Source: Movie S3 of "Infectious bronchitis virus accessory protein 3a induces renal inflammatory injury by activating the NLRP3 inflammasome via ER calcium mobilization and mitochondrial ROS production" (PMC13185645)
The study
The authors work on infectious bronchitis virus, a chicken coronavirus, and test how its proteins relate to inflammasome signalling and to calcium handling in host cells. For part of this they use G-CEPIA1er, a green fluorescent calcium probe targeted to the endoplasmic reticulum, and thapsigargin (TG), a drug that blocks the SERCA calcium pump.

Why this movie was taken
It is one of four control movies for the probe (G-CEPIA1er or EGFP, each with or without 1 µM TG). Here BHK cells (hamster kidney line) carry only an EGFP-expressing control plasmid; the caption lists no TG and no virus. Green is EGFP, which is not a calcium sensor. Live confocal imaging, 100x oil objective, about 24 h after transfection, laser kept at 10-20% of maximum to limit bleaching. Single panel, 120 frames; the printed clock (h:min:s) runs from 0 to 17 min 7 s, so about 8.6 s per frame if evenly spaced. No scale bar is visible in the frames shown.

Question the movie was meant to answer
How does green fluorescence in untreated EGFP-expressing cells behave over the imaging period?

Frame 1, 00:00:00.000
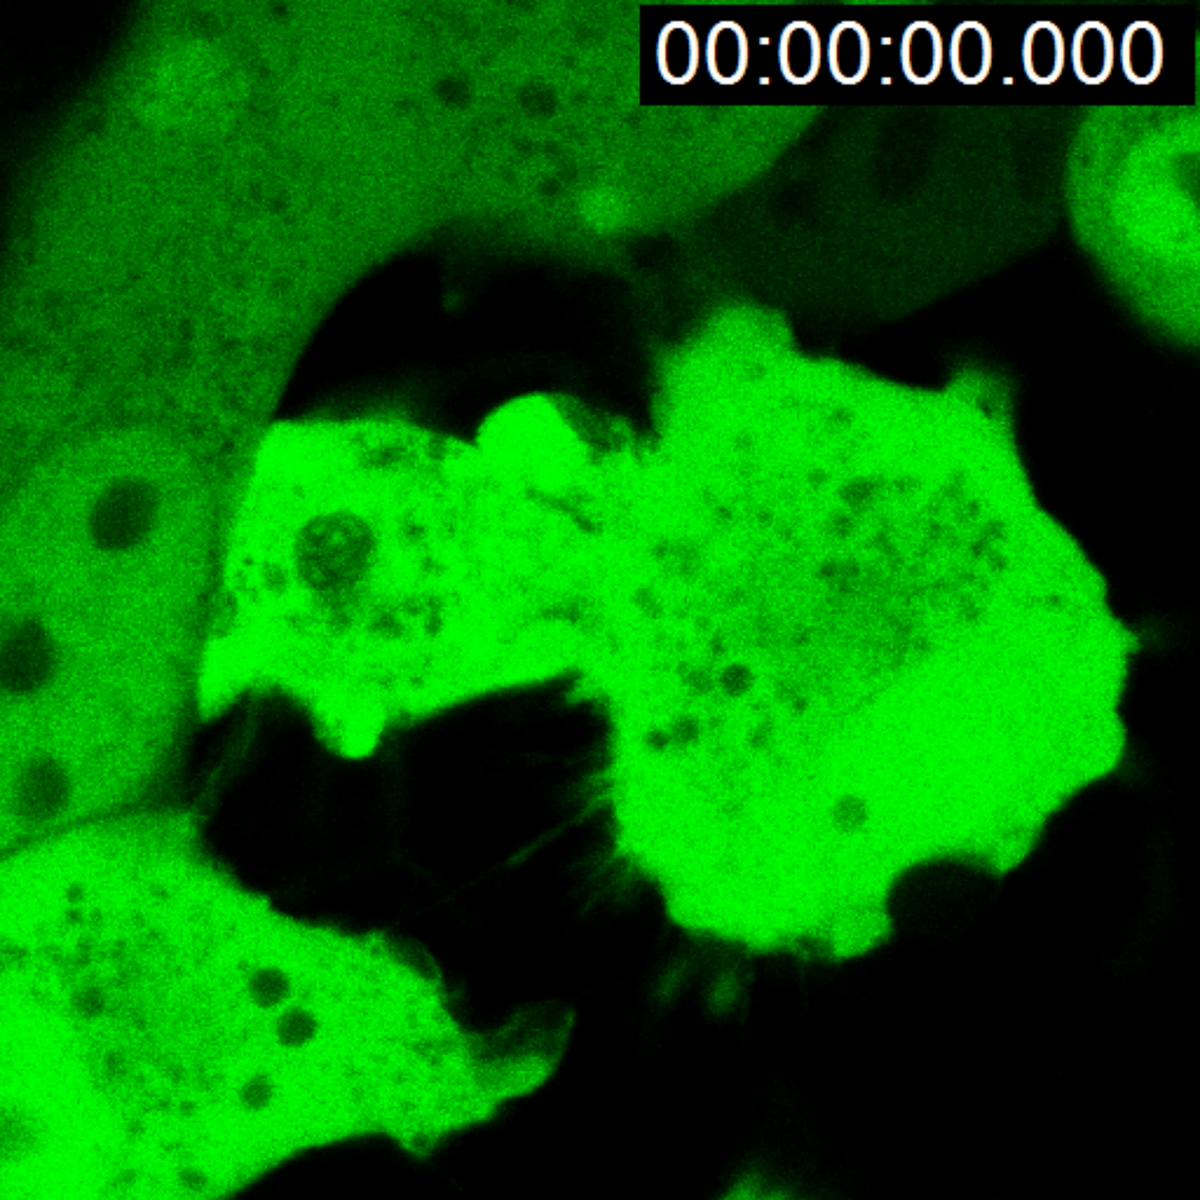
These BHK cells are making EGFP from a transiently transfected plasmid, and about a day later the protein fills their cytoplasm. Untargeted EGFP is small enough to diffuse through the cytosol and into the nucleus, but membrane-bound organelles exclude it. Its signal therefore reports how much protein is present and where the cell body lies, not calcium. With SERCA uninhibited, the ER should keep refilling its calcium store, but EGFP cannot show this. The movie instead tests what expression, bleaching, focus and cell movement do to fluorescence without a calcium sensor or TG.

At time zero the cells differ widely in EGFP level, probably because they took up different plasmid doses. The brightest look close to saturation, which could hide small changes there. Small dark holes in their cytoplasm are probably vesicles, vacuoles or lipid droplets, and one larger vacuole-like body has a textured interior. In the dimmer cell beside them, a faintly outlined oval holding three dark bodies is probably the nucleus with nucleoli, which EGFP enters poorly. The bright cells keep sharp margins and retain their EGFP, consistent with intact membranes. Fine filopodia or retraction fibres and rounded protrusions at their edges suggest an active cortex, though one frame cannot show movement.

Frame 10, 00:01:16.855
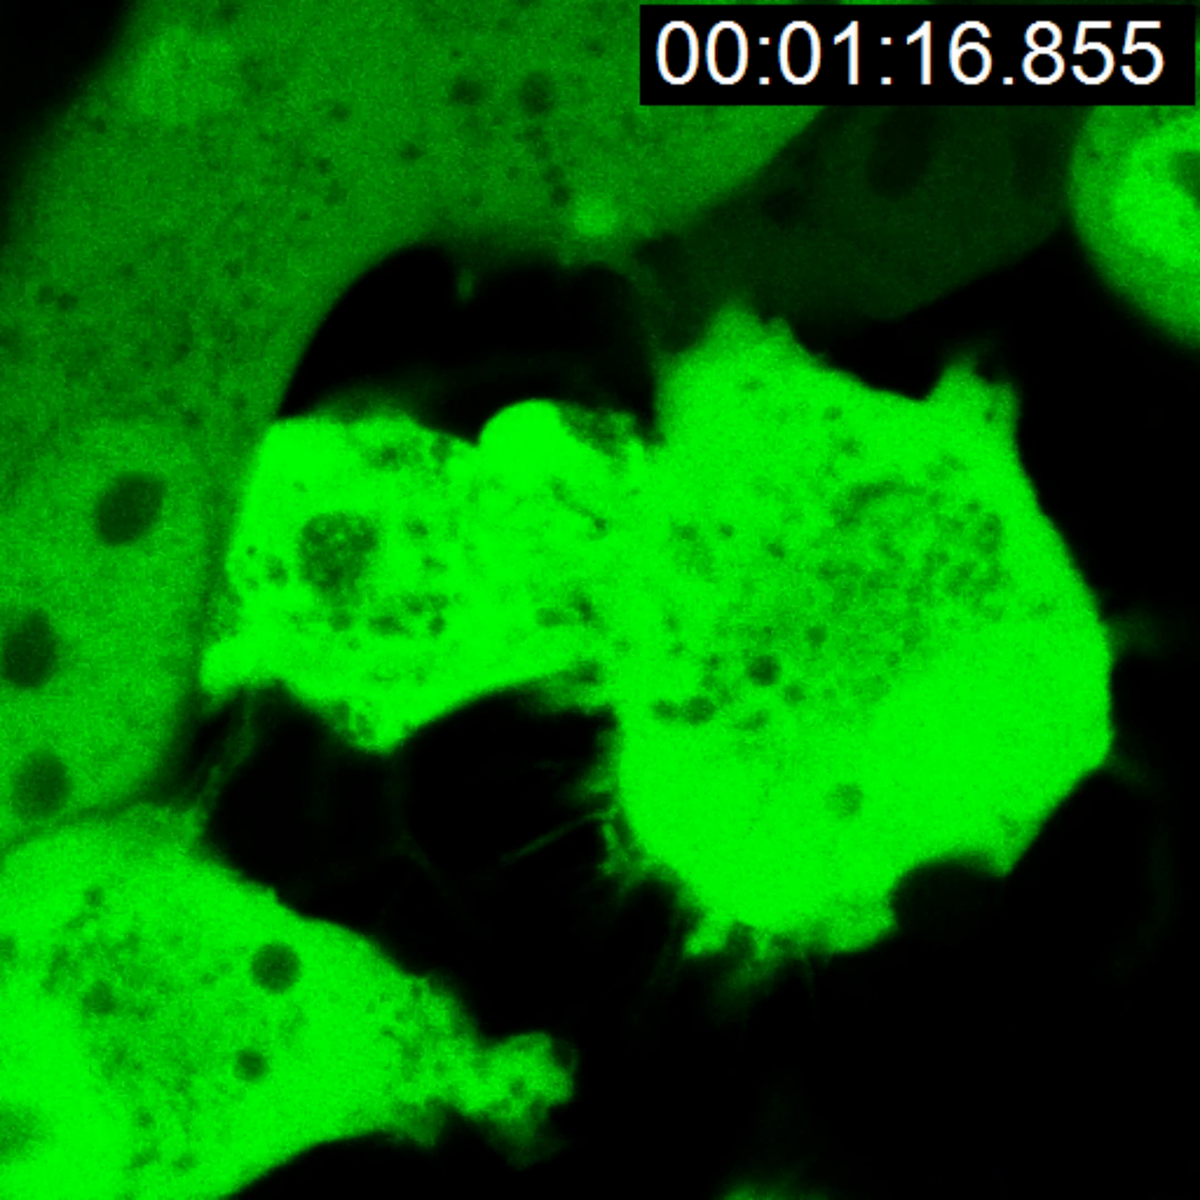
The cells keep remodelling their membranes while holding their EGFP, so the probe is retained in a physically active cell. In the lower bright cell, two neighbouring vacuoles move together, touch at about 34 s, and one frame later, at about 42 s, are replaced by one larger body that persists. Its diameter, roughly a quarter larger, is about what pooling two equal spheres would give, so fusion is likelier than one drifting out of focus. Such quick merging suggests fluid-filled endosomes or macropinosomes, though EGFP exclusion cannot identify them.

The same cell's tip turns from a thin sheet into spikes, then a lobed, hole-filled protrusion, probably actin-driven ruffling that may be trapping fluid. The rounded bulge under the neighbouring bright cell flattens after about 51 s, as a bleb does when the cortex re-forms and contracts. The largest cell's outer margin draws in slightly.

The dimmer, unsaturated cells do not fade; their EGFP signal rises by about 3-9%. New protein is unlikely to explain a rise this quick across cells, so settling focus or laser output is probable.

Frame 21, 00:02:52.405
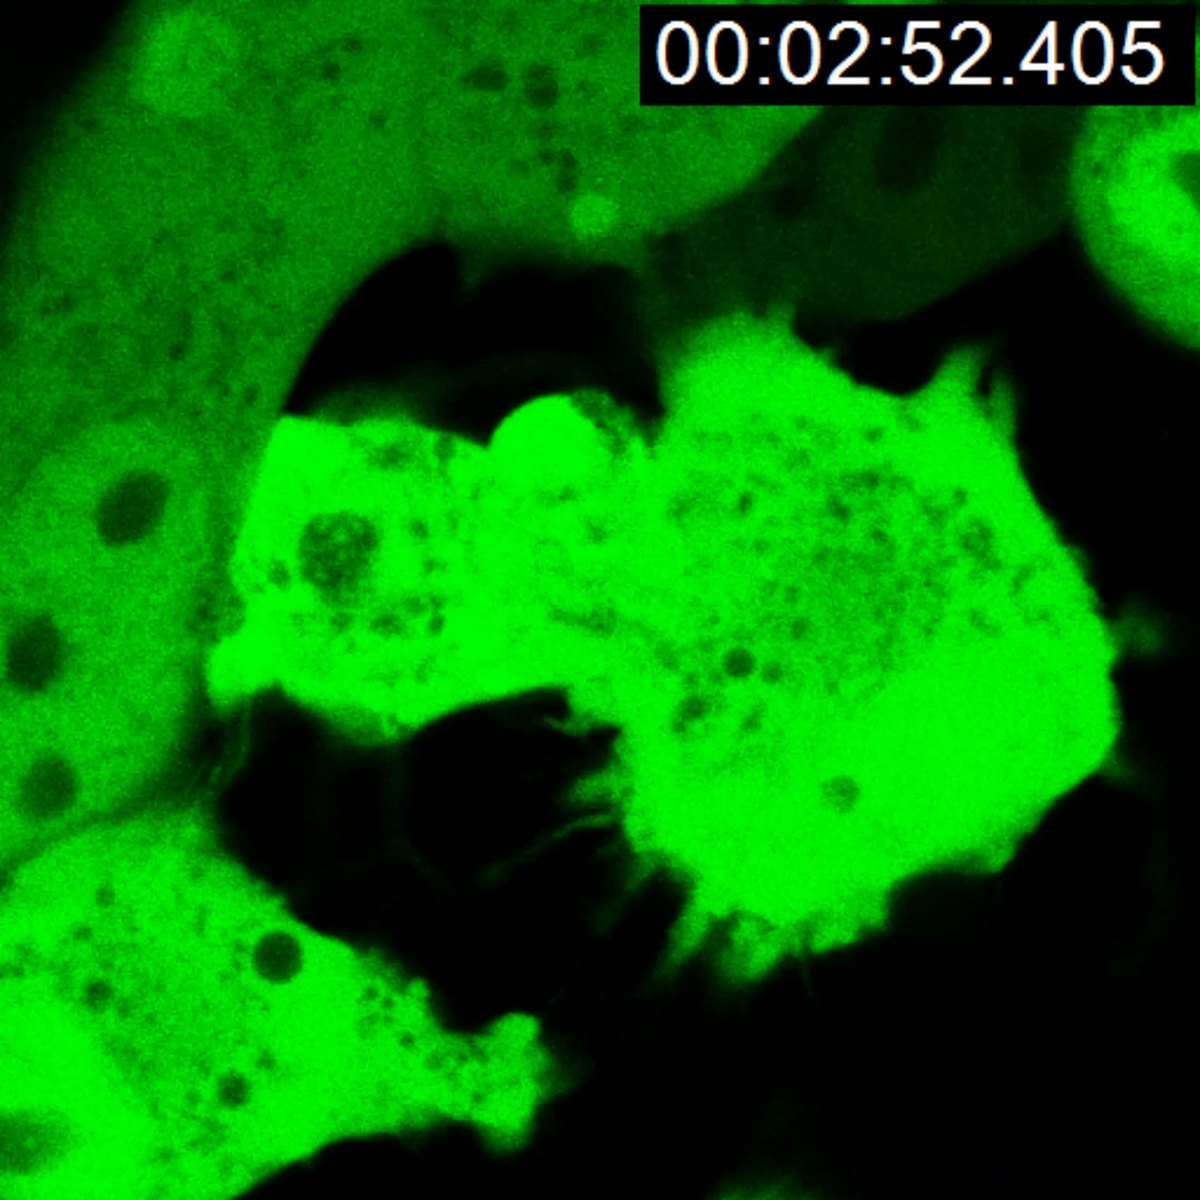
The cells keep working their actin-rich edges without any visible change in EGFP level. At the lower bright cell's tip, a thin loop of membrane rises by 1:52, persists at 2:00, then thickens and folds back by 2:35, leaving a blunt, forked end. A faint sheet on its flank likewise collapses into small knobs. This is how ruffles behave, and it supports the earlier reading. Clear holes crowd the neck behind the tip and could be newly swallowed fluid, but none is seen sealing off. The merged vacuole stays round and about the same size, as expected for fusion.

The largest cell's fringe facing the gap becomes coarser and spikier, while a concave notch farther along its margin partly fills. Its small vesicles shift position, probably by cytoskeletal transport.

The dimmer cells still show no obvious fading. In the upper one, some vesicles fade from view as a brighter rounded area sharpens, possibly a slight focus shift.

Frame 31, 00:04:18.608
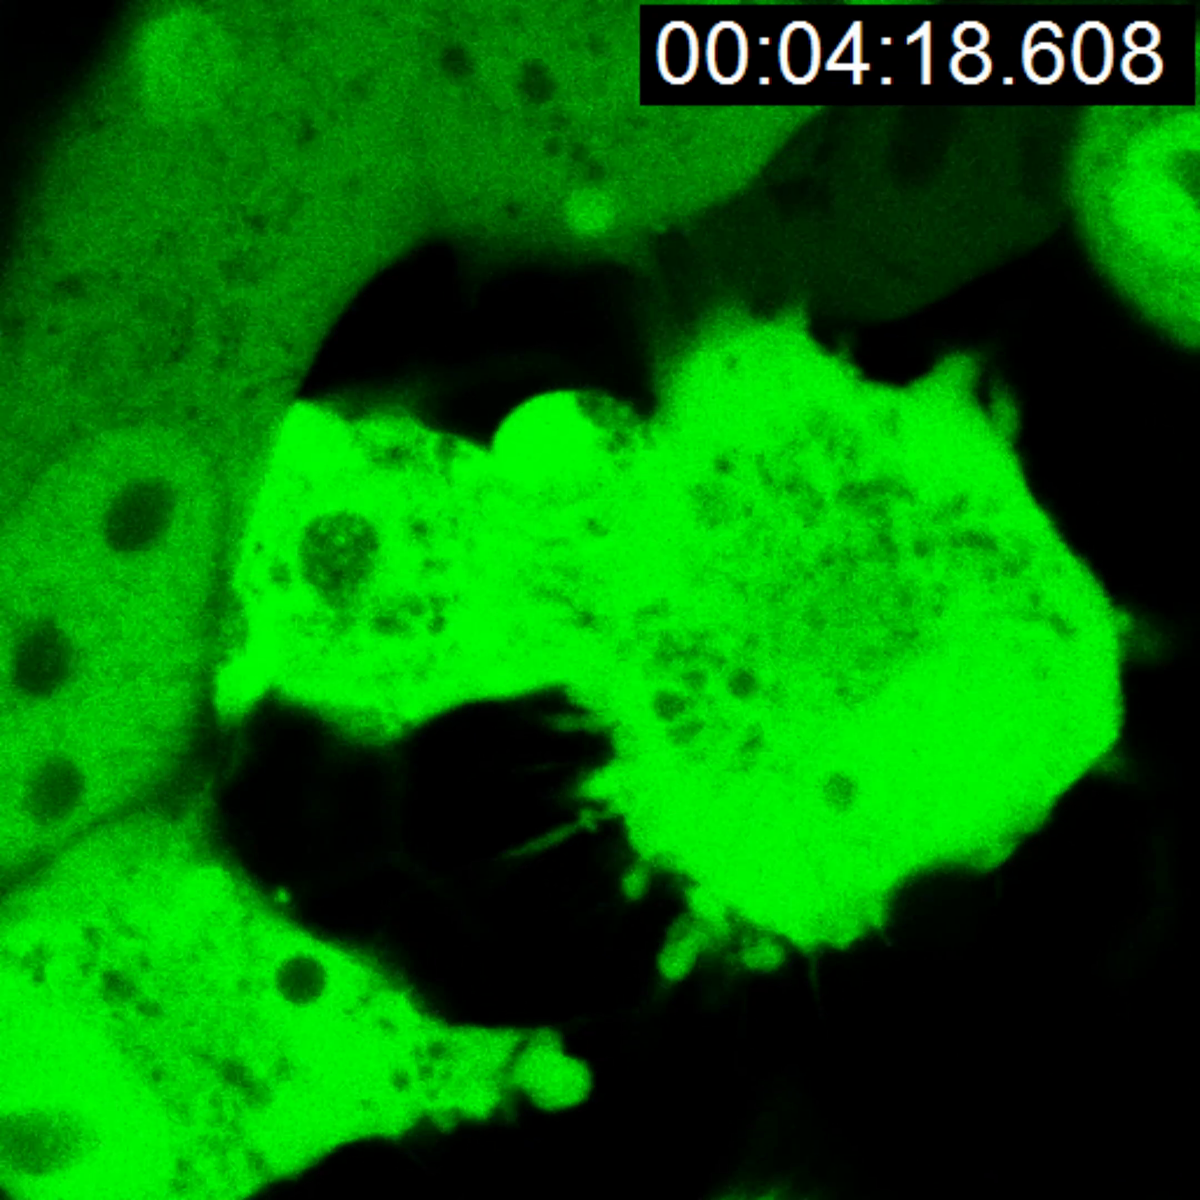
The bright cells are pulling in thin protrusions and rounding up their ends, while EGFP in the unsaturated cells shows no clear fading. At the lower bright cell's tip, a faint sheet extends by 3:09, thickens by 3:35 and becomes a round, EGFP-filled knob by 3:53, which stays on a narrowed neck. Cytosol probably filled it as the ruffle collapsed, though a pressure-driven bleb could look similar. The sheet is dim because it is thin, so brightness at these edges reports thickness rather than EGFP level.

The largest cell's spikes facing the gap shorten from about 3:35 and end as rounded knobs, with one fibre beaded at its base. This suggests retraction, with cytosol collecting in the remnants. Clear vesicles gather behind this edge, by transport or swelling.

The merged vacuole moves toward the tip at about constant size. In the dimmer cell, the three dark bodies shift slightly together, supporting their identity as nucleoli within one nucleus.

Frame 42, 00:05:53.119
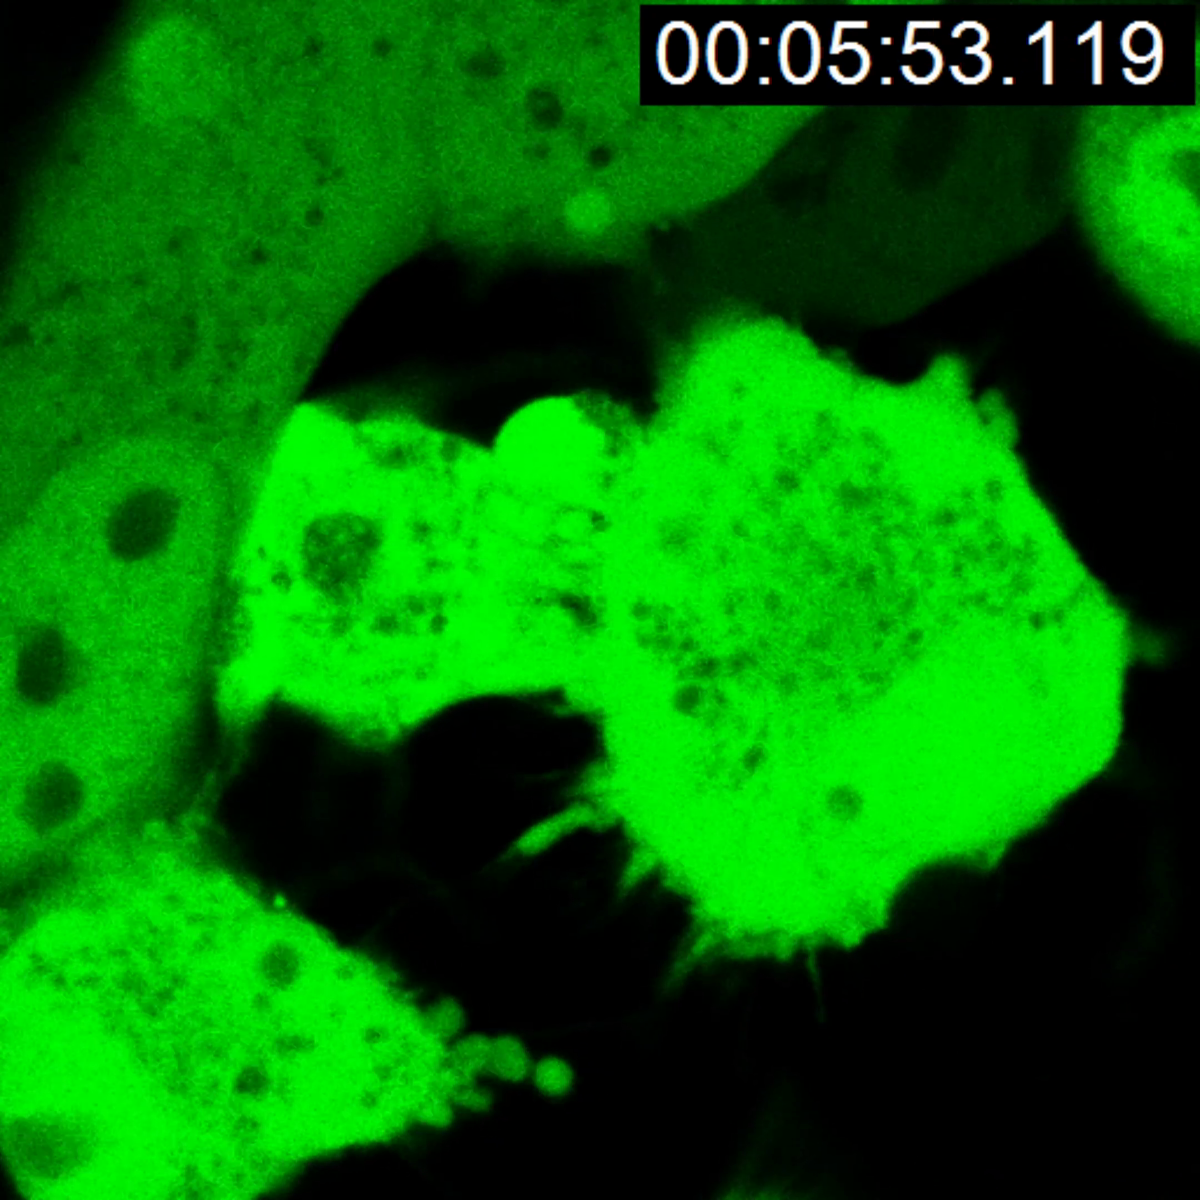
The lower bright cell is drawing in its tip while small, round, EGFP-filled buds form along it. The earlier knob shortens and flattens into the tip by 4:53. A bud appears on the flank by 5:10, and by 5:53 several form a row beyond the retracted edge. Round buds on a contracting cell suggest blebs, where pressure pushes membrane off the cortex, so I now favour blebbing more than before for the earlier knob too. Beading of a retracting, thinned strand could look similar. The outermost bud may be detached, or joined by a neck too thin to see.

The merged vacuole turns back from the tip and looks smaller and paler, by shrinking or leaving the focal plane.

The largest cell does the opposite: its knobs give way to tapered spikes by 5:10, so their rounding was temporary, and one fibre thickens into a band, probably by renewed actin assembly. The unsaturated cells still show no clear fading despite this reshaping.

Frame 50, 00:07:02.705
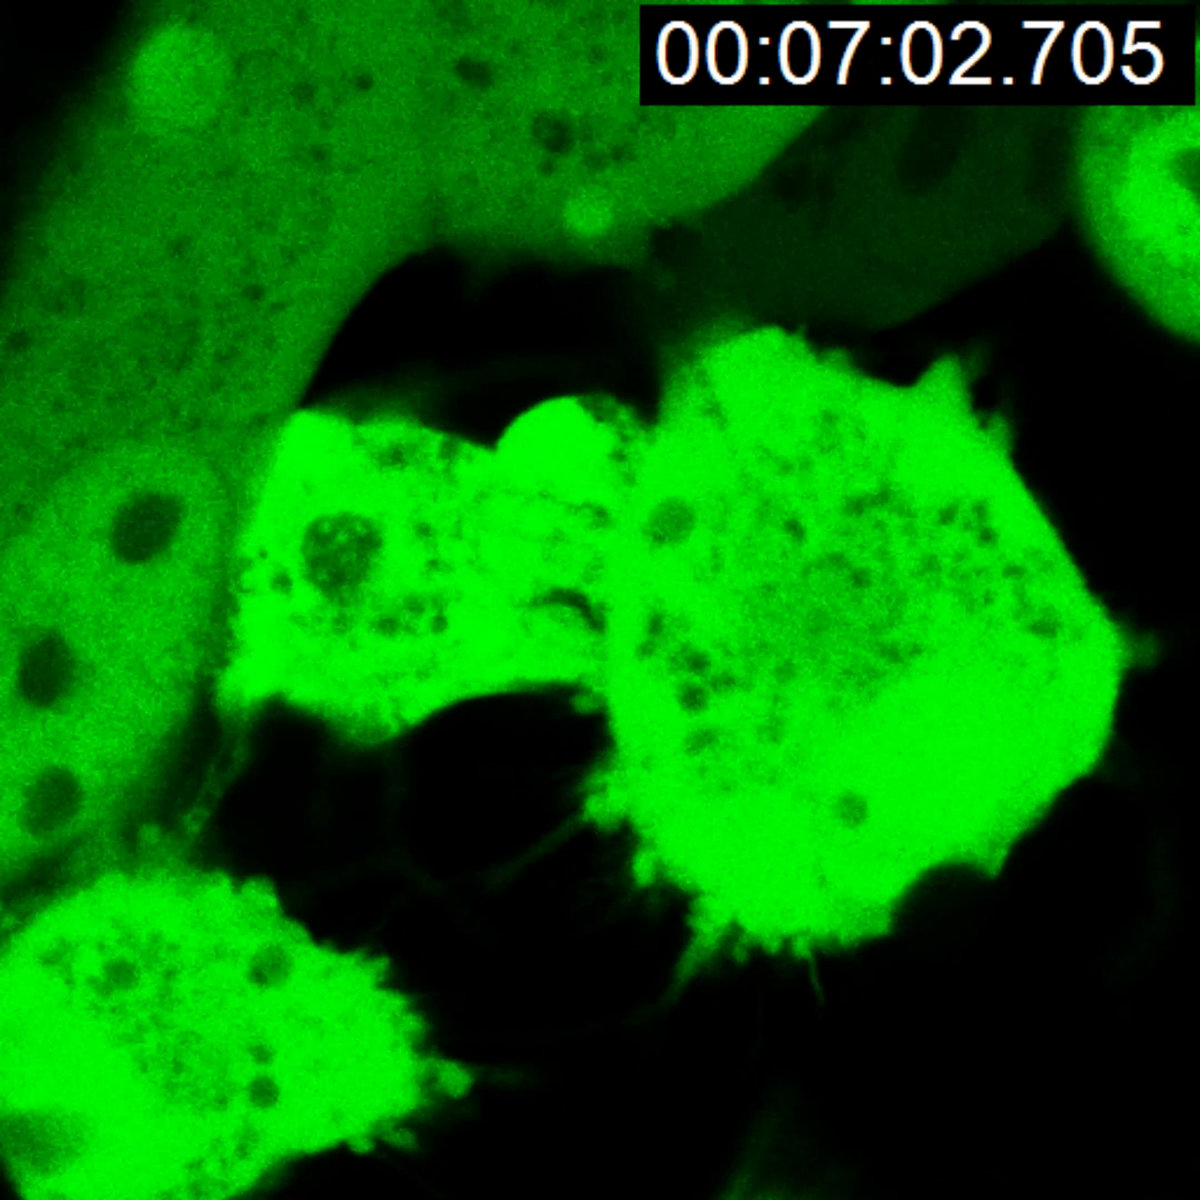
The lower bright cell is contracting and reeling in the buds at its tip. Its outermost bud moves inward throughout, at first at about the pace of the withdrawing edge, then two to three times faster after about 6:19, and it reaches the edge by about 6:54. Because it finally outruns the edge, it was very probably pulled in on a tether rather than shed. At 7:02 a faint fibre runs outward past it, so cytosol-filled beads on a retracting, still-anchored strand now look at least as likely as the blebs I favoured. The cell's upper flank also draws in, and its smooth edge becomes scalloped with small buds and spikes, probably because actomyosin contraction leaves surplus membrane. The merged vacuole keeps shrinking and paling, so it is probably leaving the focal plane or losing fluid.

The largest cell's thick band empties back into a knob at its base by about 6:54, leaving a thin, straight fibre that resembles a retraction fibre under tension. A small dark cleft also opens where this cell meets the middle cell, perhaps as tension separates or thins the overlap.

EGFP shows no clear fading in the unsaturated cells, so untreated cells can retract strongly without losing signal.

